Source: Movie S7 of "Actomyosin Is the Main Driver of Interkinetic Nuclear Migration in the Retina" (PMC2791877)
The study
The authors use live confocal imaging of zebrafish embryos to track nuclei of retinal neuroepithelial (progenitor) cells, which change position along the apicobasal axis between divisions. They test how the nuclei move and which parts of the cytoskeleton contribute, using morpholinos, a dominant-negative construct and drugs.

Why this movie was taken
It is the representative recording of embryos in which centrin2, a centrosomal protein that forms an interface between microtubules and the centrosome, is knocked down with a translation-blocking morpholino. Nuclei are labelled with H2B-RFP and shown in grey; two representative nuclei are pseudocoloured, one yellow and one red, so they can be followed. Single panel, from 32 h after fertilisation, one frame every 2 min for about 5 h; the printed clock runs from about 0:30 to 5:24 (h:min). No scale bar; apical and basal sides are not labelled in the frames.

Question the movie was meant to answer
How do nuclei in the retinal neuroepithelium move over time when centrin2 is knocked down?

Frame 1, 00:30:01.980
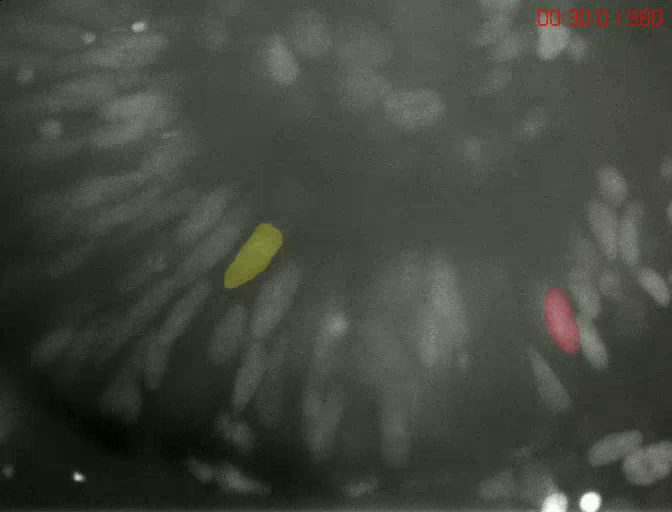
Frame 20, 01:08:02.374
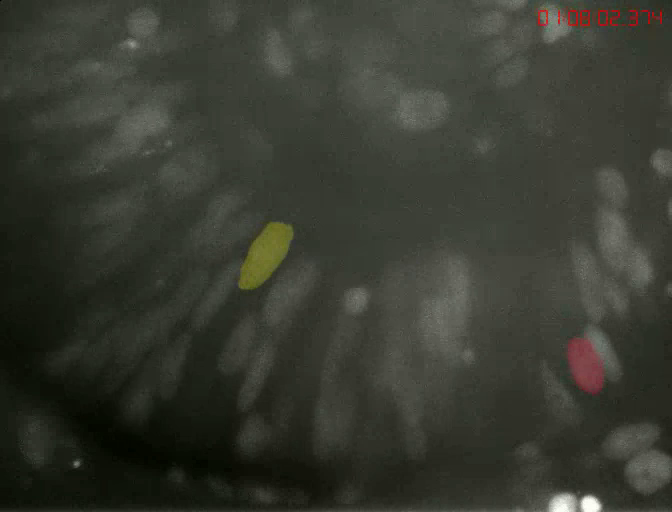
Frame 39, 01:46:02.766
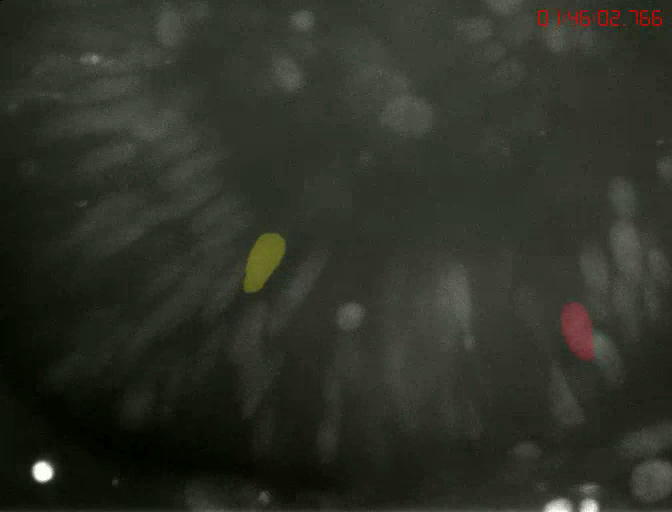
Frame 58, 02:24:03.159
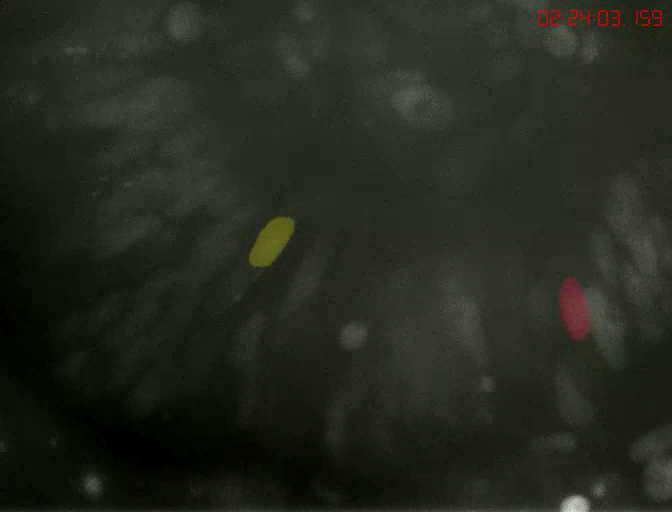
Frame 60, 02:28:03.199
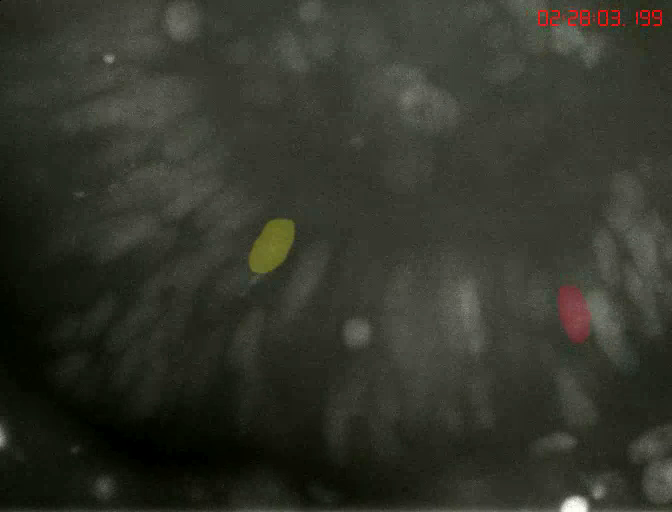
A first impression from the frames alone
A probably dead, undivided body travels farther than either tracked nucleus and lasts about five hours. Frames: it stays smooth, round and undivided throughout, is far brighter than its neighbours after 3:40, swings both ways, then moves stepwise to the apical border and stays there, becoming dimmer late. Established: dying epithelial cells can be extruded or engulfed, and apoptotic debris in zebrafish is often cleared quickly. Inference: if dead, it is an internal tracer showing that surrounding forces alone can produce strokes larger than those of the tracked nuclei, which weakens any reading of such strokes as nucleus-autonomous. Its persistence would also suggest slow clearance. A G2- or mitosis-delayed nucleus after centrosome disruption is the alternative.

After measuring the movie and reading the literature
One round, undivided nucleus drifts across fish retina
In one fish embryo lacking centrin2, one small round nucleus that may be dying jiggles for over two and a half hours and then drifts to the outer side of the retina without dividing, but the movie cannot show whether it is dead or merely pushed.

What cannot be tested comes first: the movie has no death marker, no membrane label and no inert tracer, so neither death nor passive transport of this body is shown. It is also a single body.

The retina here is a crescent of elongated nuclei around the lens, apical side at the bottom. One short, round, dense body can be followed through all 148 frames without a gap, and it never divides or breaks up. It is about 0.4 of a neighbour's area but just as wide.

For about 160 min it wanders over 44 px with no net travel. It then goes about 99 px, some 17 um, apically, with one reversal, and slows for the last half hour. Drift is only a few pixels. It exceeds both coloured nuclei in apicobasal range (128 against 42 and 60 px), though path lengths are similar. Its early 30-min MSD, about 11 um2, is like the published centrin-morphant average.

The brightening at 3:40 is an artefact: the whole picture changes gain in one frame. The body was already about three times a neighbour and its late fading is shared.

Shape, density and lack of division favour a dying nucleus, and loss of other centrosomal or spindle-pole proteins raises apoptosis in this tissue. Several measurements go the other way. The body does not shrink steadily. Its fastest stretch, about 0.41 um/min, equals the average of living centrin-morphant nuclei approaching mitosis in Fig 3D. Its swings do not follow those of nearby objects. Two compact bodies in the Colcemide movie hardly move in 142 min, and a second one in this movie ends more basal, so only 1 of 4 tracked went apically. A delayed living nucleus is a serious rival. The claim that surrounding forces alone produced these strokes is therefore not supported by a test.

The wider lesson is not new. The authors suggest that wandering comes from nudges by neighbours, and Fig 4D shows this body unmarked. The nearest paper opened, on crowding in the fish retina, notes that inert beads in mouse cortex moved much like nuclei, with a basal bias. What remains is one unreported track. A caspase reporter with a membrane label, in several control and morphant retinas, would settle it.

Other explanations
(1) Living nucleus, G2-delayed or mitosis-defective, about 25%. For: its fastest speed and its distance are within the pre-mitotic range of Fig 3B and 3D; normal width; centrosome-gene knockdown delays prometaphase. Against: no metaphase figure or division, including about 34 min near the border; whole trip about 2.2 h with a reversal against 5-30 min runs; round and dense from the start.
(2) Dead body actively carried by a phagocyte or engulfing neighbour, about 15% (within the 60% dead). For: intact round cargo moving both ways. Against: one radial column. Only nuclei are labelled, so not testable.
(3) Macrophage, early neuron or other nucleus, about 10%. Against: no lateral roaming (x range 38 px, much of it tissue drift).
(4) Artefact of tracking, drift or focus, under 5%: kymograph and crops show one unbroken object, drift at most 7 px in y. The brightness change IS an artefact of gain. Motion in z is untested.

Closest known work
Nearest opened: PMC7538155 (eLife 2020, passages). Zebrafish retinal nuclei in G1/S move diffusively under crowding, and it states that inanimate microbeads in mouse cortex 'migrate much like nuclei' (citing Kosodo 2011, PMC3101991, not opened). Same: a passive-tracer argument for nuclear wander. Differs: beads are basally biased and known to be inert; this is one body of unknown state, ending apically.
PMC2791877 (source, opened): same movie, neighbour-nudge idea; body not discussed.
PMC3814721 (passages opened): apoptosis and prometaphase delay after stil, aspm, wdr62 or odf2 loss in zebrafish retina; no tracks of dead bodies in the passages read.
PMC4309187 (passages opened): review crediting passive basal movement.
PMC13522565 (abstract opening only): epithelial clearance of apoptotic cells.
Left as new: one unreported track of one round body, no new principle.

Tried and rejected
Tissue drift as cause. Real brightening at 3:40 and body-specific late dimming (gain change and shared fading). Shared tissue oscillation (no positive correlation; coloured outlines are hand-drawn and noisy). A regular 50-min rhythm: only three turns, not claimed. A general apical route for compact bodies: 1 of 4. Progressive shrinkage expected of pyknosis: not seen, area rises then falls, partly threshold and saturation. Track of the nucleus just apical to the body failed after about frame 123 and was dropped. Searches for tracks of dead cells in zebrafish neuroepithelium found none in titles or abstracts, which is weak evidence of absence.

